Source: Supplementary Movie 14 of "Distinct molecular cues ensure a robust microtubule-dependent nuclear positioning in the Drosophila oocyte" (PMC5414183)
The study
The authors culture dissected Drosophila egg chambers in a micro chamber and film them live for up to 10 h around stages 6 to 7 of oogenesis, to study how the oocyte nucleus is positioned and what microtubules and centrosomes contribute. Early in oogenesis the centrosomes of the 15 nurse cells enter the oocyte, giving a potential group of 16.

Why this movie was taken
It is part of the description of the centrosomes in oocytes with no stated knockdown or drug. Fs(2)Ket-GFP (green, a tagged β-importin) marks the nuclear envelope; Asl-tdTomato (red) marks centrioles, and so centrosomes. Single panel. The printed clock runs from 0 to 580 min; with about 59 distinct frames, this suggests roughly 10 min per frame. A scale bar is drawn but its length is not stated for this movie. The orientation of the egg chamber and the stage at time 0 are not labelled.

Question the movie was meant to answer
Where are the centrosomes in the oocyte relative to each other and to the nucleus, and does their arrangement change over time?

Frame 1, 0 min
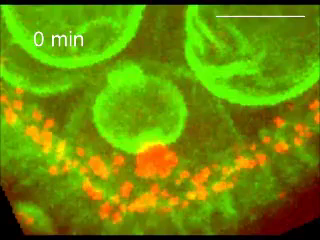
The oocyte sits at the posterior of its egg chamber as a wedge, domed into the large polyploid nurse cells, whose nuclei are outlined by Fs(2)Ket-GFP, and resting on the curved follicular epithelium. The membrane facing the nurse cells, including both sloping sides of the dome, is therefore anterior, and the two anterior corners are where it meets the follicle cells. Earlier in oogenesis the nurse cells also gave the oocyte their centrioles. Around stages 6 to 7 the oocyte nucleus normally moves to one of these corners, where Gurken signalling later sets the dorsal side. Earlier work showed that this movement depends on microtubules, which mainly push the nucleus, and that centrosomes normally cluster between nucleus and posterior pole beforehand [PMC10814754]. Whether the inherited centrosomes stay together therefore bears on where such forces arise.

At the start, the oocyte's centrosomes are gathered into one compact Asl-tdTomato mass against the posterior face of the nucleus, too bright and tight to count individually. The many smaller Asl spots arching beyond it most likely belong to follicle cells, whose centrosomes lie apically, facing the oocyte. The nucleus is round and lies near the middle of the oocyte's width, close under the anterior membrane, so it has not yet migrated to a corner. β-importin is enriched on the envelope beside the cluster, perhaps reflecting microtubule-based accumulation there, but a second patch on the nurse cell side shows that centrosome proximity cannot explain all of it.

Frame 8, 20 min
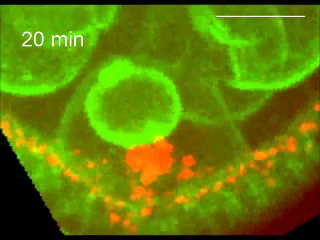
The oocyte's centrosomes behave as a loose, deformable group that stays beside the posterior face of the nucleus. By 10 min the compact Asl mass has spread along the envelope, with smaller foci just behind it. By 20 min it is a lobed clump, with a separate pair to one side and a few foci trailing toward the posterior. Microtubules and motors probably keep shuffling the centrosomes while holding most of them together. The nurse cell nuclei and follicular row also change in appearance, so a shift in focal plane or tilt could have revealed foci that were already separate. This tempers my earlier description of a single mass.

The envelope flattens against the spread cluster at 10 min and is rounder again at 20 min. That would fit transient microtubule pushing, though neither microtubules nor force is visible here. The nucleus has moved little relative to the oocyte's borders, so migration is not yet evident. Both β-importin-rich regions persist.

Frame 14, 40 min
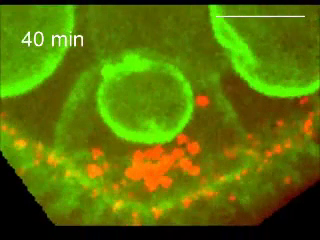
The oocyte's centrosomes loosen and regroup without leaving the posterior side of the nucleus. By 30 min the Asl mass has opened into a curved band, with separate foci strung along the envelope. By 40 min most form a branched clump slightly away from it, flanked by outliers. Motors and microtubules probably rearrange these loosely linked centrosomes, although focal changes may alter how many appear joined.

One Asl focus lies anterior to the nucleus near a nurse cell nucleus at 30 min, and a similar one sits beside the oocyte nucleus at 40 min. If they are the same, it moved posteriorly, perhaps as a straggler entering from a nurse cell. Ten-minute sampling and an unseen ring canal leave that unproven.

The posterior envelope is flat and angular at 30 min, then rounder with a small inward fold facing the cluster at 40 min. This recurring deformation fits local pushing, but the nucleus still has not migrated.

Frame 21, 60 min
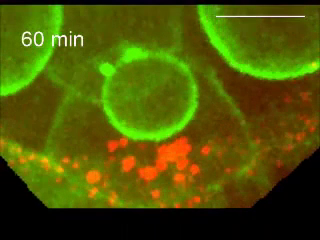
The oocyte's centrosomes first draw together, then partly disperse, all within the posterior half of the cell. At 50 min most Asl signal forms one branched clump reaching the posterior envelope. By 60 min a smaller clump lies to one side of the nuclear midline, with separate foci scattered behind the nucleus and two close to the envelope. The links between centrosomes therefore seem weak and reversible, perhaps reflecting competing motor and microtubule forces. Part of the spread may come from a focal shift, since cell borders and the follicular row also look different.

The lone focus beside the nucleus is gone by 50 min. It may have joined the group or left the plane, so its entry from a nurse cell remains unproven.

The posterior fold is lost by 50 min, and the nucleus is nearly circular by 60 min, as expected if local pushing eased while the centrosomes spread. It still has not migrated. The anterior β-importin patch now resolves into two bodies, one protruding outside the envelope, possibly importin-rich cytoplasmic membranes.

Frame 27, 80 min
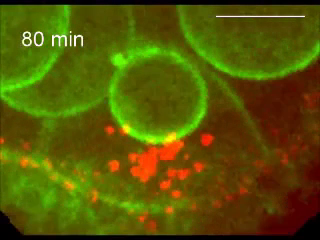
The oocyte's centrosomes complete another cycle of gathering and partial separation while staying behind the nucleus. By 70 min most of the Asl signal has drawn into one large branched mass centred on the posterior envelope. By 80 min it has pulled into two barely joined lobes, one touching the envelope, with foci to both sides of the nucleus and a few toward the posterior cortex. Motors and microtubules probably keep rearranging these weak links. Some of the change may come from depth, since the rounded envelope of another nurse cell nucleus comes into view across the oocyte's anterior membrane, presumably above or below it.

At 80 min several foci overlap the envelope, yet it stays almost circular. Close centrosomes are therefore not enough to dent the nucleus, which weakens my link between clustering and local pushing. The nucleus remains near the middle of the oocyte's width, close to the anterior membrane and with most of the cytoplasm behind it, so migration to a corner has not begun. The elongated anterior β-importin patch has faded, leaving mainly the protruding body.

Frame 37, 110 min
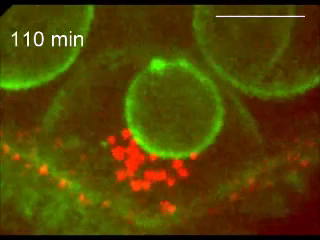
The oocyte's centrosomes shift from behind the nucleus to one posterior flank while remaining a loose group. At 90 min most Asl signal forms a compact, branched column on the posterior envelope. By 100 min it has split into two arms, and by 110 min the largest clump hugs one flank, with foci scattered behind the nucleus and one small group near the posterior cortex.

The nucleus moves away from the clump, toward the anterior membrane on the opposite side. It goes from about mid-width to a little past it, and the gap to that membrane narrows to roughly a tenth of a nuclear diameter. Because the shift is measured against the oocyte's own borders, simple drift of the chamber does not explain it, although tilt could contribute. This fits pushing from the centrosome side. The protruding β-importin body also moves around the envelope in the same sense as the cluster, mostly by 100 min; the nucleus may be turning.

At 100 min a nurse cell envelope overlaps the oocyte nucleus, so structures from different depths are seen together. My 80 min argument against local pushing is therefore weaker, because overlapping Asl need not touch the envelope.

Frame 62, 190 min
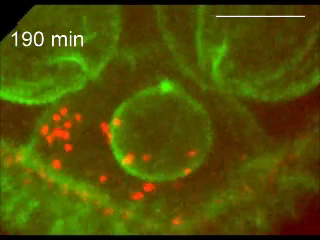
The oocyte's centrosomes now split into separate populations, while the nucleus approaches one anterior corner and then falls back. Most Asl signal remains a dense clump on the nuclear flank through 130 min. Foci spread outward from about 150 min, and the clump breaks up between 160 and 180 min. By 190 min about ten centrosomes form a loose group near the opposite anterior corner, while others remain on the envelope or behind the nucleus. Motors may be pulling some along cortical microtubules, though these are unlabelled. Foci overlying the nuclear interior from 120 min probably lie above or below it.

The nucleus is displaced furthest from the clump at about 140 to 160 min, when it almost touches the sloping anterior membrane near the corner. As the clump disperses it returns to mid-width and moves posteriorly, so that the gap behind it shrinks to roughly a quarter of its diameter. It has left the anterior membrane for the centre of the cell. This timing fits weakened pushing from the flank, although neighbouring nurse cell nuclei also change position and overlap, so tilt may contribute. The β-importin body continues around the envelope in the same sense, mainly by 130 min, which strengthens the case for nuclear turning.

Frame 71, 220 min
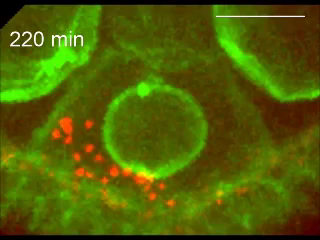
The oocyte's centrosomes partly regather behind the nucleus, so the split seen at 190 min is reversible. By 200 min the population near the anterior corner has rearranged into a short row and a looser posterior subgroup. The nuclear flank then clears of Asl, and by 210 min foci collect at the posterior envelope. At 220 min centrosomes form a broken chain from near that corner to a cluster on the posterior envelope. Motors probably draw them back along microtubules, but the neighbouring nurse cell nuclei look markedly different, so a change in depth could account for some gains and losses.

The envelope flattens or dips slightly beside the new cluster at 210 min and stays angular there at 220 min, with β-importin again enriched. This renews the case for local pushing, though traction could deform it too. The β-importin body shifts back around the envelope, mainly after 210 min, opposite to its earlier movement; if the nucleus is turning, its direction is not fixed. The nucleus lies in the middle of the oocyte, away from both anterior corners.

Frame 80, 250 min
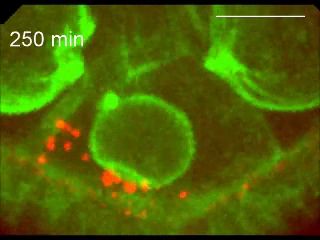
The oocyte's centrosomes sort into two groups, one along the sloping anterior membrane near one corner and one on the posterior envelope. By 230 min the broken chain has resolved into a tight Asl row lining the nurse cell border and a band pressed to the nucleus. The row breaks into separate foci by 240 min and a loose arc by 250 min, with one focus near the nuclear flank. Cortical motors may have aligned it briefly, but its attachment was evidently short-lived.

The envelope flattens beside the posterior group, and this facet follows it toward the nuclear flank, becoming slightly concave by 250 min with β-importin enriched along it. Such tracking strengthens the case for local force, probably microtubule pushing. Yet the nucleus drifts toward the centrosome-rich corner and closer to the posterior cortex, so any pushing does not dominate its net movement. The β-importin body moves around the envelope opposite to the cluster, so nuclear turning alone cannot be carrying both.

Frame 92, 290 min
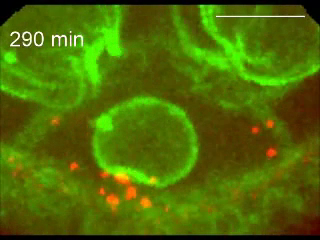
The oocyte's posterior centrosomes bunch tightly and then loosen, and the nuclear envelope stays dented beside them. By 260 min they form one dense Asl mass and the flat facet deepens into a clear notch. By 290 min most foci have backed off toward the posterior cortex, yet the concavity and its β-importin enrichment remain, with some Asl still at the envelope. This fits sustained pushing by microtubules from the cluster, although a slowly relaxing envelope would also stay dented.

The group near the anterior corner gathers at 260 min and rearranges closer to the nucleus by 270 min, then only one or two dim foci remain at 280 min. One focus appears near the opposite anterior corner at 280 min and three by 290 min. Nurse cell nuclei change sharply at the same step, so a shift in depth is likelier than a crossing. The β-importin body overlies the nuclear interior at 280 min and returns to the rim by 290 min, so its apparent circling partly reflects depth, weakening my nuclear-turning reading. The nucleus, now close to the posterior cortex, barely moves.

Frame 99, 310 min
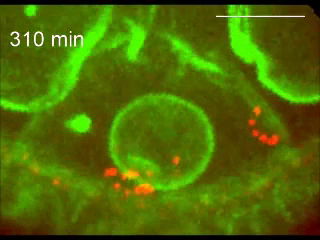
The oocyte now holds two well-separated centrosome groups, one in the nuclear dent and one lining the anterior membrane near the opposite corner. The dent deepens as the posterior group closes up: by 300 min Asl packs into it, and by 310 min a β-importin-lined fold reaches inside the nuclear outline, with centrosomes spread across its mouth. This fits sustained microtubule pushing better than a passively relaxing dent. The lone focus over the nuclear interior probably lies above or below it.

The corner group persists and grows from three foci to an arc of at least five. Its members may be gathering there or entering the imaged depth.

The nucleus shifts modestly toward that corner, away from the posterior group, as pushing would predict, but the nurse cell nuclei also change position, so tilt remains possible. The β-importin body leaves the envelope by 300 min and sits free in the cytoplasm by 310 min, supporting an importin-rich cytoplasmic structure. Its earlier circling was therefore a poor marker of nuclear turning.

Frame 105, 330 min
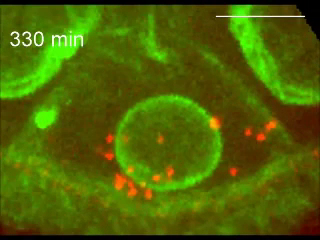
The oocyte's centrosomes loosen again, and the nuclear dent shrinks with them. At 320 min the posterior Asl group is a tight clump at the mouth of the dent, which has moved with it toward the nuclear flank and still carries a β-importin-lined fold. By 330 min the clump has opened into separate foci, some up that flank and others overlying the nucleus, while the fold fades to a diffuse patch and the outline is smoother. This parallel change favours local, reversible force, probably microtubule pushing, although the fold may partly have left the imaged depth.

The arc near the opposite anterior corner straightens along the anterior membrane at 320 min, then scatters, leaving foci between membrane and nucleus and one bright spot on the facing envelope. Roughly 15 to 18 foci are now distinguishable, at the lower end of the 15 to 32 reported because oocyte centrosomes are partly duplicated [PMC10814754]; overlap makes this approximate.

The nucleus moves only slightly further from the posterior group and stays near the posterior cortex. The free β-importin body drifts toward the anterior membrane on the other side of the oocyte, confirming that it moves independently of the nucleus.

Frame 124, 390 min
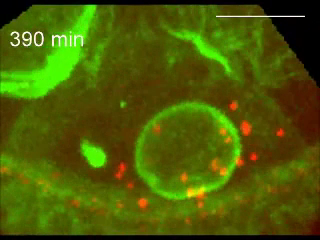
The oocyte nucleus starts to move along the posterior cortex toward one anterior corner, while its centrosomes redistribute from the old dent to that side. At 340 min Asl foci still line the dented posterior flank while the corner group tightens near the anterior membrane. By 360 min the old group has thinned, the dent has gone, and a larger group spreads between nucleus and corner; twenty or more foci can be distinguished, so some were hidden earlier. Foci then gather on the posterior envelope, which flattens or becomes faintly concave beside them at 380 min and eases by 390 min as centrosomes spread out. A facet forming at a new site strengthens the case for local, reversible force, probably from microtubules, over passive relaxation.

Pushing by the corner group alone would drive the nucleus the other way, so posterior centrosomes, other microtubules or flow may move it. The free β-importin body moves in the same sense, and the nearby nurse cell envelope folds and largely leaves view, so flow or tilt could account for some of the drift.

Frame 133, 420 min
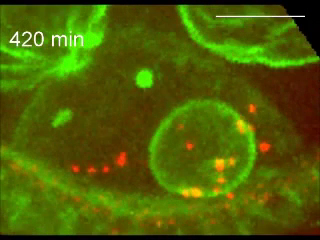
The oocyte nucleus slides along the posterior cortex toward the anterior corner, and its posterior side is indented again. A β-importin-lined fold enters the posterior envelope by 400 min. At 410 min it lies well inside the nuclear outline with Asl foci strung along it, so some foci seemingly inside the nucleus may actually sit in a surface groove. By 420 min the outline is round, but a short β-importin-lined streak with foci beside it persists within it, so the groove has probably shrunk or turned to face out of plane.

On the opposite side, by 410 min about four foci line up in the cytoplasm between the nucleus and the far corner, well inside the posterior cortex. The nucleus moves away from this row, as pushing would predict. By 420 min its centre lies about two thirds of the way across the oocyte, and only about a quarter of a nuclear diameter separates it from the anterior membrane near the corner. A nurse cell nucleus re-enters view, so tilt may contribute.

A round β-importin body touches the envelope at 400 to 410 min and is free by 420 min, while another lies elsewhere. My earlier tracking of one body may therefore have mixed several.

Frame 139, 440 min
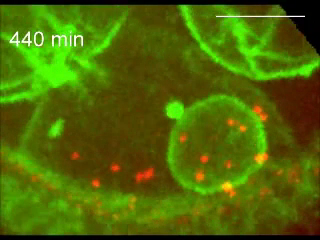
The oocyte nucleus reaches the anterior corner. By 440 min it almost touches both the nurse-cell-facing membrane and the posterior cortex where they converge on the follicle cells, and the gap to the anterior membrane is only about a tenth of its diameter, down from over half at 370 min. The facing nurse cell nucleus keeps its lateral position and shifts posteriorly, so whole-chamber movement does not explain this. The same place is taken by nuclei that complete migration in other oocytes of this study, so this is probably arrival. Centrosomes sit both behind and ahead of the nucleus, so its direction probably reflects a balance of microtubule forces.

The trailing Asl row breaks into a zigzag at 430 min. By 440 min a tight pair lies nearer the posterior cortex and three foci are scattered, so the row was another short-lived arrangement. The centrosomes around the nucleus also spread out. The β-importin-lined fold is still visible posteriorly at 430 min and gone by 440 min, leaving a mildly flattened flank between two Asl groups. About 17 foci are distinguishable.

The round β-importin body first moves away from the nucleus, then returns within ten minutes to touch the envelope. The elongated body moves much less, so uniform flow seems unlikely and motor transport is possible.

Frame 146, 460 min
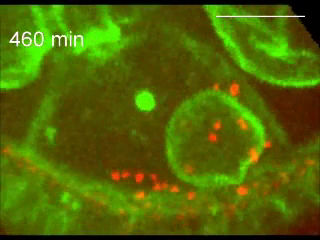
The oocyte nucleus holds its place in the anterior corner, while its centrosomes divide into a posterior cortical string behind it and a group around it. By 450 min scattered foci draw toward the nucleus's posterior edge, and by 460 min about eight form a staggered row just inside the posterior cortex. This second row suggests that motors or microtubules repeatedly align centrosomes on the side the nucleus has left, though a shift in depth may help bring them into view.

The envelope is slightly angular at 450 min and by 460 min has a sharp, β-importin-lined notch between two Asl foci on the side facing the follicle cells. This again fits local microtubule pushing. The long row lies beside no comparable dent, so centrosome number alone does not set the deformation. The flank facing the anterior membrane also becomes straighter and its β-importin rim thickens, perhaps because the nucleus is now pressed or anchored against that membrane.

Two foci lie just ahead of the nucleus, in the narrow space before the anterior membrane. The round β-importin body leaves the envelope again by 450 min, so its contact is transient.

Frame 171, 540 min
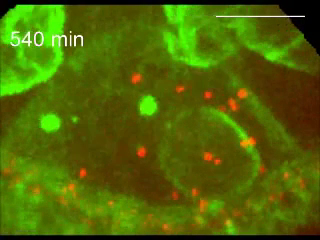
The oocyte nucleus stays in the anterior corner while its centrosomes abandon the posterior row and spread widely, several now lying ahead of it. By 470 min the row has bunched against the nucleus's trailing edge and the notch has gone. Foci then overlie the nucleus and line its flanks through 500 min. By 540 min about six form a loose chain between nucleus and nurse cells, and others sit on the corner-facing flank, over the nucleus or behind it.

The envelope facing the anterior membrane carries a thick β-importin band throughout, doubled in places at about 490 to 510 min and nearly straight by 530 min, with Asl foci along it. The doubling is probably a fold, so the nucleus may be pressed against, or anchored to, that side. The centrosomes beside it could add local microtubule force, but neither explanation is tested here. Elsewhere many foci overlie the nucleus without denting it.

After 500 min the nucleus slips slightly posteriorly and the gap to the anterior membrane widens to about a quarter of its diameter. The rest of its envelope also fades and the nurse cell nuclei change, so tilt or a depth shift may explain this; it has not left the corner. Between 530 and 540 min a round β-importin body and nearby Asl foci shift anteriorly together, so local flow or shared transport is possible.

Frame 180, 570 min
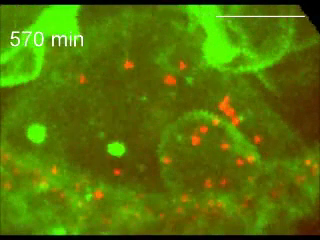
The oocyte's centrosomes keep separating into subgroups, now mainly between the nucleus and the nurse cells and over the nucleus, which remains in its anterior corner. By 550 min about four Asl foci form a short row along the flank facing the anterior membrane. It bunches up by 560 min and is a dense, elongated clump by 570 min, while four sites of signal spread toward the nurse cells. Weak, reversible links remain the best reading.

The straight, β-importin-rich face of the envelope persists beside the clump and its band is broad at 570 min. Because this face was already flat before the clump formed, the clump cannot be its sole cause; contact with the anterior side or earlier centrosomes could contribute. Changing nurse cell envelopes also suggest some depth shift. Many foci overlying the nucleus still leave no visible dent.

The nearer β-importin body swings away from the nucleus, anteriorly, then sharply posteriorly, while the other drifts little. It leaves the anterior foci behind, so my earlier suggestion of shared transport is not supported as a lasting link.

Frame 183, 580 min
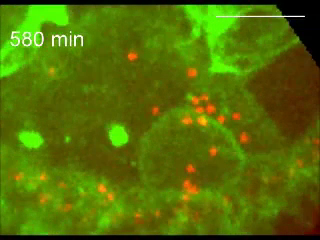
The oocyte's centrosomes finish the movie as a loose, changing set, most of them now gathered at the anterior side of the nucleus. The dense Asl clump of 570 min has opened into about nine separate foci on or near the envelope facing the nurse cells. Two or three others remain near the nurse cells, two overlie the nucleus and a small group sits at its posterior edge. About 18 foci are distinguishable, within the reported range of 15 to 32 [PMC10814754], so the earlier clumps were probably separable centrosomes held by weak links.

The anterior-facing envelope curves outward again and its broad β-importin band thins to a rim. That fits relief of local force, although a depth change could contribute. The nucleus appears to shift, but the nurse cell borders move with it and the whole chamber seems to have turned; measured against the oocyte's own borders it remains beside the same anterior corner. It has therefore kept its off-centre position from 440 min to the end while its centrosomes rearranged around it, so holding it there does not need one compact cluster.

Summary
The oocyte inherits its nurse cells' centrosomes, and earlier work showed that microtubules mainly push its nucleus to an anterior corner, where the nurse-cell-facing membrane meets the follicle cells [PMC10814754]. Microtubules are unlabelled here, so force is inferred. At 0 min the Asl-marked centrosomes form one compact mass behind a nucleus lying close under the anterior membrane. They loosen and regroup there until about 100 min, then shift to one posterior flank by 110 min, while the nucleus nears the anterior membrane on the other side (closest at about 140 min). From 150 to 190 min the centrosomes spread toward the opposite anterior corner and the nucleus returns to the centre, reaching the posterior cortex's vicinity by 250 to 290 min. By 290 to 310 min groups lie at the nuclear dent and near the corner the nucleus will occupy. From about 360 min the nucleus slides along the posterior cortex to that corner, arriving by 440 min and staying beside it to 580 min. Scattered centrosomes surround it, mostly on its anterior side at the end. Depth changes and tilt limit the detail of its path.

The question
The arrangement clearly changes: one mass behind the nucleus (0 min), a loose group on its posterior flank (110 min), separated groups (290 min), scattered foci on several sides (440 min) and a mostly anterior set (580 min). Centrosomes therefore act as a loose, reversible group rather than a fixed cluster, and their posterior position is not maintained. The nucleus nevertheless reaches an anterior corner, so a single compact cluster travelling with it is not essential. In a companion movie of the same study the centrosomes stay one compact spot on the migrating nucleus, so this oocyte is probably the less usual case. Other work found that oocytes without centrosomes still move their nucleus, but more slowly [PMC10814754]. Roughly 16 to 20 or more foci can be distinguished, within the reported 15 to 32. Exact number and contacts stay uncertain because foci over the nucleus probably lie above or below it, and ten-minute sampling prevents tracking individuals.

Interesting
First, β-importin-lined dents form beside centrosome groups (290, 310, 410, 460 min) and then fade. They could report local microtubule pushing; I am moderately confident, since many nearby foci leave no dent. Yet the nucleus drifts toward a centrosome-rich corner at about 250 min and again after 360 min, so these groups do not simply push it away. Imaging labelled growing microtubules in 3D, then depolymerising them or ablating a cluster, would test this.

Second, once in the corner the nucleus has a flattened envelope with a thick β-importin band facing the anterior membrane (460 to 570 min). It may be pressed or anchored there; confidence is low because centrosomes lie on the same side. Membrane and microtubule markers, with dynein or kinesin-1 inhibition, would separate these.

Third, round or elongated β-importin bodies touch the nucleus and later lie free in the cytoplasm (440, 580 min). Similar bodies occur in other Fs(2)Ket-GFP oocytes of this study, so they are not peculiar to this cell. They may be importin-rich membranes, perhaps annulate lamellae, or protein aggregates. Their independent movement is fairly secure, their identity a guess. Nucleoporin and membrane markers, electron microscopy and an independent β-importin tag would help.

